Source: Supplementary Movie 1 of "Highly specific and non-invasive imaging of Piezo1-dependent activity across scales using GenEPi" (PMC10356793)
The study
Piezo1 is a membrane channel opened by mechanical force that lets in calcium. The authors fused a low-affinity green calcium sensor (a GCaMP) to the C-terminus of human Piezo1 through a short linker, and test the reporter in cultured cells, heart-muscle microtissues and zebrafish.

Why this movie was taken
It is part of the tests of the reporter in single cells without externally applied force. One live HEK293T cell transiently expresses GenEPi (doxycycline-inducible plasmid, induced 24 h before imaging). It is filmed by TIRF microscopy, which lights only a thin layer where the cell meets the glass, so the view is of its ventral (lower) surface. Green is GenEPi: it marks where the tagged channel is, and is designed to brighten when calcium near the channel rises. Single panel; printed clock 0 to 74 s. The methods give 10 frames per second for recording; the interval between frames shown here is not stated. Scale bar 5 µm.

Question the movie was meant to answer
How is the GenEPi signal distributed over the lower membrane, and what, if anything, happens to its position and brightness over time?

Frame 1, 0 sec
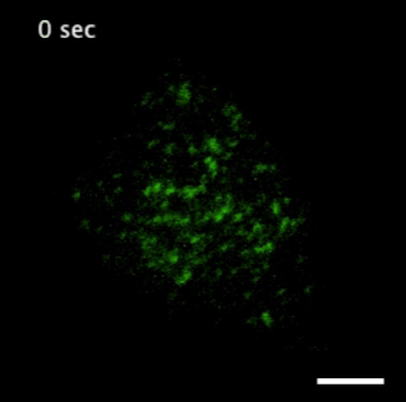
This HEK293T cell has been induced to make GenEPi, human Piezo1 carrying a low-affinity GCaMP at its C-terminus. From other work, Piezo1 is a trimer that bends the membrane into a dome. Tension flattens the dome and opens the central pore, and calcium then enters close to the cytosolic C-terminal side where the sensor sits. Low affinity should make the sensor favour the high calcium near an open mouth over the modest rises of bulk cytosol. Nobody is pushing on this cell, so any force on its channels would have to come from the cell itself, for example actomyosin pulling against its adhesions. The movie asks whether the channels stay put and whether their signal flickers.

At the start, GenEPi is spread unevenly over an adherent footprint roughly 20 µm across. It forms patches about a micrometre wide, some joined into short bands through the middle of the cell, with fainter signal between them and sparse spots toward the margins. Patches this size probably hold many channels, in the plasma membrane or in vesicles or ER just above it. One frame cannot separate channel density from calcium, and membrane lying nearer the glass would also look brighter, so channel activity is still unknown.

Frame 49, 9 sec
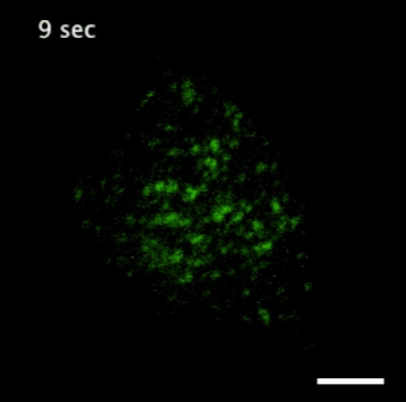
Over these 9 s the GenEPi patches largely hold their places while their outlines slowly rework. The central bands and most peripheral spots can be matched one to one, with shifts of only a few tenths of a micrometre. In other cells, Piezo1 diffuses at about 0.07 µm²/s, enough to wander 1-2 µm in this time [PMC6685976], although part of the population is nearly immobile [PMC12820997]. The persistent patches therefore suggest that channels are confined, sit in larger membrane structures, or exchange while the patch remains.

The clearest change is in the lower of the central bands. Its middle becomes about half again as bright between roughly 4 and 7 s and stays bright to 9 s, and the band as a whole gains about a fifth. Elsewhere, a patch near the lower edge of the central group fades, and a patch above the bands loses its tail and becomes rounder. A rise held for seconds in one band could be channels gathering, membrane settling toward the glass, or sustained local calcium entry. No patch shows a brief flash and the cell's total signal is flat, so channel opening is not established; openings shorter than the roughly 0.6 s between images could be missed.

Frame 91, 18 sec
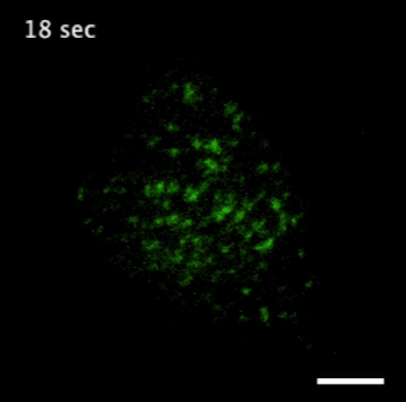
The GenEPi pattern keeps its layout, but the lower central membrane loses signal locally. The lower band, bright since about 6 s, holds until about 13 s and then dims, its brightest part falling by about a third by 18 s. As it weakens it looks broken into puncta, which may be separate channel-rich sites or only uneven remnants of one structure. A compact patch beneath it fades from about 12 s and is weak, broken signal by 18 s. Beside it, a brighter patch blurs into the surrounding diffuse signal by 12-13 s, and that area then dims too.

Most other patches persist, and a small spot nearer the lower margin becomes clearer, so uniform bleaching or a whole-cell focus change cannot explain the pattern. The band was bright for nearly 10 s, while common GCaMPs lose calcium at 1-5 per second at room temperature [PMC5138832]. One brief opening would therefore not last this long. Channels gathering and dispersing, membrane settling and lifting within the TIRF layer, or a sustained local calcium rise that then ended all remain possible. Still no patch flashes.

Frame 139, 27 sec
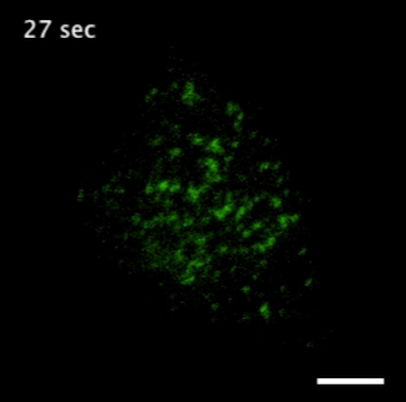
The cell keeps its overall GenEPi layout for another 9 s, while channel-bearing membrane is remodelled locally. The lower band blurs into a weak, continuous strip by about 19-21 s and goes on dimming to little more than half its brightness at 9 s. The diffuse signal toward the lower-left margin also thins, by roughly a fifth, continuing the loss already under way. This margin may be lifting from the glass or losing channels.

Elsewhere, a patch above the central bands extends toward its neighbour, with a faint bridge between them at about 22-25 s. At one flank, an elongated patch becomes compact and about a third brighter, and a clear gap opens between it and the spot above. Another patch nearby loses some brightness and stretches out. Neighbouring patches changing in opposite directions over seconds favour local movement of channels or membrane, perhaps through cortical actin or vesicle and ER motion, over a cell-wide calcium rise. Local calcium cannot be excluded, but no patch flashes, so channel opening remains unproven.

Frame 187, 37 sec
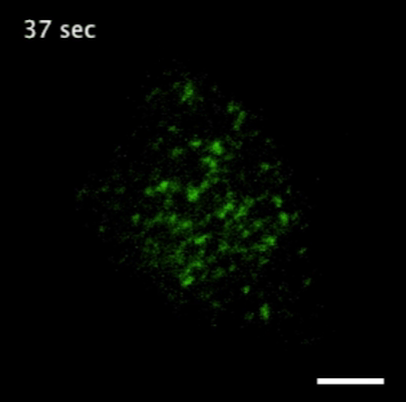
The cell still holds its channel-bearing membrane in much the same arrangement, with most GenEPi patches traceable across another 10 s, while the middle of the cell begins to regain signal. The lower band, faintest at about 27 s, recovers by about a third by 37 s. Below the centre, a diffuse patch gathers from about 30-32 s into a short, brighter streak that is still there at 37 s. The strong central band to its upper right remains in place. Its lower end dims slightly from about 33 s and it looks thinner and lobed in some images, but no lasting gap forms. A narrow strand linking the central patch to the one above it varies in clarity but is distinct at 35-37 s.

A strand joining patches suggests that some are parts of a continuous membrane structure, perhaps a fold of ventral membrane or underlying ER, rather than isolated channel clusters. The gathering takes seconds and the cell's outer parts keep their brightness, which fits local rearrangement better than a cell-wide calcium rise. Slow local calcium changes remain possible, but no distinct flash marks channel opening.

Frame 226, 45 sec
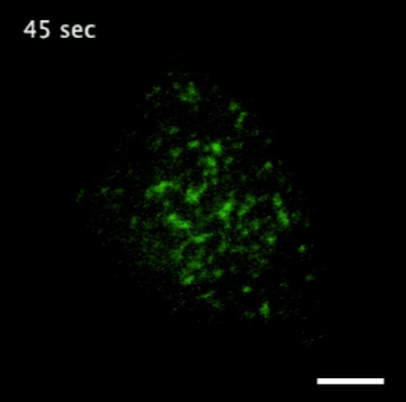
The centre of the cell brightens while its outer parts do not. From about 38 s the GenEPi signal within roughly 4 µm of the middle climbs by about 15% to 45 s, and beyond that the average is flat. The lower band contributes most visibly, condensing from about 38-40 s into a short diagonal that is now nearly as bright as the band was at 9 s. The central streak to its upper right also strengthens, with a compact bright core by 45 s. At the right flank two spots lengthen toward each other, while a patch below them loses its tail and shrinks to a small spot. The strand between the central patch and the one above thins and looks interrupted by 45 s, so any continuity there is changeable.

A rise confined to the centre argues against a stronger lamp or a whole-cell calcium rise, and a gain cannot be bleaching. The middle of the ventral membrane, or ER beneath it, may be settling into the TIRF layer, channels may be arriving, or calcium may be rising slowly there. Recovery of a band near its old position suggests that a local scaffold, perhaps cortical actin or ER contacts, retains channels. No site flashes.

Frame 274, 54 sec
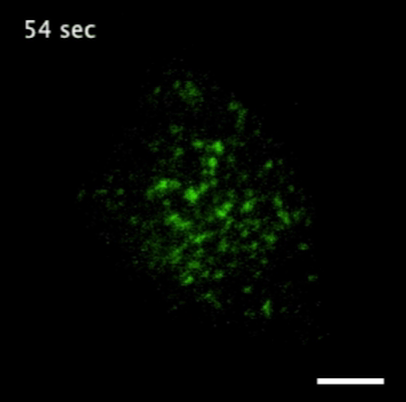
The cell's central GenEPi region goes on brightening, by a further 5-8% over these 9 s, while the periphery stays level. The gain is uneven. The central patch becomes rounder and about a fifth brighter from about 51 s, and a beaded trail again links it toward the patch above, so the interrupted strand was not permanently lost. Just right of the central streak, a diffuse patch condenses within 1-3 s into a compact spot that is still present at 54 s. The streak itself loses a little brightness. At the right flank, signal fills much of the gap between the two spots, most completely at about 48-51 s and less so by 54 s.

Bridges that strengthen and weaken while their endpoints stay put fit channels in a flexible membrane network, or membrane moving within the TIRF layer, with the patches probably anchored. The new spot and the brighter central patch last for seconds, unlike a brief calcium flash. The slow central rise could still include sustained calcium entry, since the sensor cannot distinguish it from more channels or membrane nearer the glass. Channel opening remains unproven.

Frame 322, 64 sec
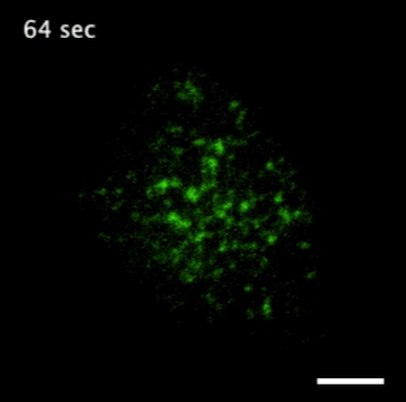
The cell keeps its GenEPi-rich sites for another 10 s, and its centre approaches a plateau, now about a third brighter than at 9-27 s. The central patch stays bright, and the diagonal band at lower left strengthens further. The central streak begins to divide into two lobes, but its total signal holds, so it is being reshaped rather than losing channels. The spot to its right stretches into a short diagonal by 57-60 s, then rounds up again by 64 s. It has therefore outlasted any single brief calcium transient by many seconds. At the right flank, the gap between the two spots reopens by 62-64 s, and near the lower margin of the central group two compact spots blur into fainter signal.

A site that changes shape but keeps its place is more likely a small membrane domain holding many channels, deformed by the cortex or by ER or vesicle motion, than one fixed rigid cluster. Dimming at the lower margin while the centre gains again argues against a focus or illumination change across the whole cell. A slow central calcium rise could contribute. Nothing flashes or spreads as a wave, so spontaneous channel opening is neither shown nor excluded.

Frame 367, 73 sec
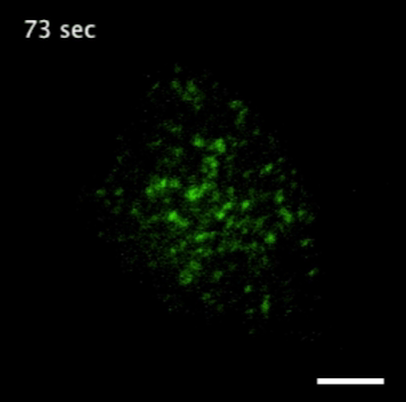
The cell ends the recording with its GenEPi-rich sites still in place and still reshaping, and the central brightening levels off. The lower-left band weakens along its right half from about 66 s while its head stays bright to 73 s. The spot right of the central streak dims, and the streak's two lobes settle into a narrow diagonal. The central patch keeps a broad, brightening arm toward the patch above, and an upper-right flank spot lengthens from about 68 s. One end of a band fading while the other persists fits channels or membrane shifting within a domain, though slow local calcium changes could contribute.

Sites along the right flank and near the tapering end now lie about 1 µm from their starting positions, mostly displaced the same way along the flank, while the central patch has barely moved. Slow edge retraction or cortical flow could carry them. Across the movie, tagged Piezo1 occupies persistent sites, and the central region gained about a third in brightness while the outer cell stayed nearly level. No flash or sweeping wave appears at this sampling. Without a separate marker for channel position or calcium, neither the slow rise nor the local changes can be assigned to channel opening.

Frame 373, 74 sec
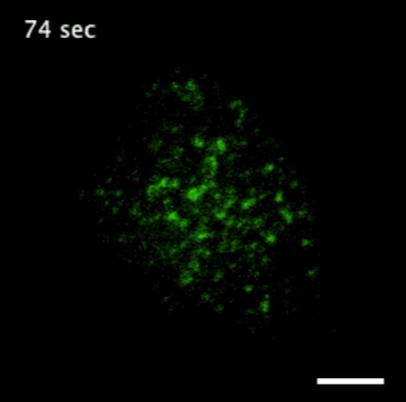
The cell's channel-rich sites do not visibly change in the final second, and nearly every GenEPi patch at 74 s sits where it was at 73 s. The spot right of the central streak looks slightly longer and the diagonal of the streak slightly more diffuse. Neighbouring images vary as much from one to the next, so neither is evidence of a new event. The spot is still present, so its dimming by 73 s was not loss of the site.

The centre remains brighter than at the start, with no flash or wave in this last second. A sustained plateau points to a lasting change in how much channel-bearing membrane lies near the glass, or in local calcium, rather than to one brief burst of opening. The recording therefore ends with persistent, slowly reshaping GenEPi sites and leaves spontaneous Piezo1 opening unresolved.

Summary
Piezo1 opens when membrane tension flattens its dome, letting calcium in beside its C-terminus, where GenEPi carries a low-affinity calcium sensor. In this unpushed HEK293T cell, any force would have to come from the cell itself, probably from actomyosin; in other cells, myosin-driven traction does evoke Piezo1 calcium flickers [PMC6685976].

GenEPi occupied micrometre-sized patches and short bands, densest centrally and sparse toward the margins, and most sites were traceable from 0 to 74 s. They were reworked over seconds. A lower central band brightened at about 4-7 s, dimmed from about 13 s to a low near 27 s, and recovered from about 33 s into a bright diagonal band. The central streak strengthened by 45 s and later divided into two lobes without losing total signal. Bridges between patches strengthened and weakened. From about 33-38 s the central region, within roughly 4 µm of the middle, brightened slowly by about a third to a plateau after 60 s. The average outside it stayed nearly level, and the lower-left margin of the patchy region thinned. No distinct flash or sweeping wave appeared.

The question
The movie answers partly. Distribution is clear: GenEPi is patchy across the lower membrane, and the same broad layout is recognisable at 0, 18, 45, 64 and 74 s. Position is also fairly clear: central sites stay within a few tenths of a micrometre, while sites along the right flank and tapering end drift by about 1 µm. Brightness changes locally over seconds, as in the lower band (6-13, 27 and 45-73 s), and slowly across the centre (33-65 s). The cause is not answered. Channel density, distance from the glass and calcium all affect one signal. A rise limited to the centre does rule out uniform bleaching or a lamp change as the main cause. Images about 0.6 s apart would show a lasting or strong flash at a patch but could miss brief or weak openings. Spontaneous Piezo1 activity is neither shown nor excluded.

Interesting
1. Sites along the right flank and tapering lower-right end shift by about 1 µm, mostly in one direction, between 0 and 74 s, while central sites barely move. This could be slow edge retraction or cortical flow. Sure of the shift, unsure of the cause. Test: track sites alongside labelled actin and a membrane marker, with and without blebbistatin, and with fiducial beads.

2. The centre brightens by about a third over some 30 s while the periphery does not. The central ventral membrane or ER could be settling into the TIRF layer, channels could be accumulating, or calcium could be rising slowly there. Sure of the rise, unsure of the mechanism. Test: two-colour TIRF with a calcium-insensitive tag on Piezo1 and a membrane marker, with external calcium removed or a Piezo1 blocker added.

3. A trail joins the central patch to those above, thins by 45 s, and is a broad arm at 64-74 s. It could be ER or a ventral membrane fold rather than separate plasma-membrane clusters. Low confidence. Test: co-image ER and plasma-membrane markers, and label only surface channels through an extracellular tag.

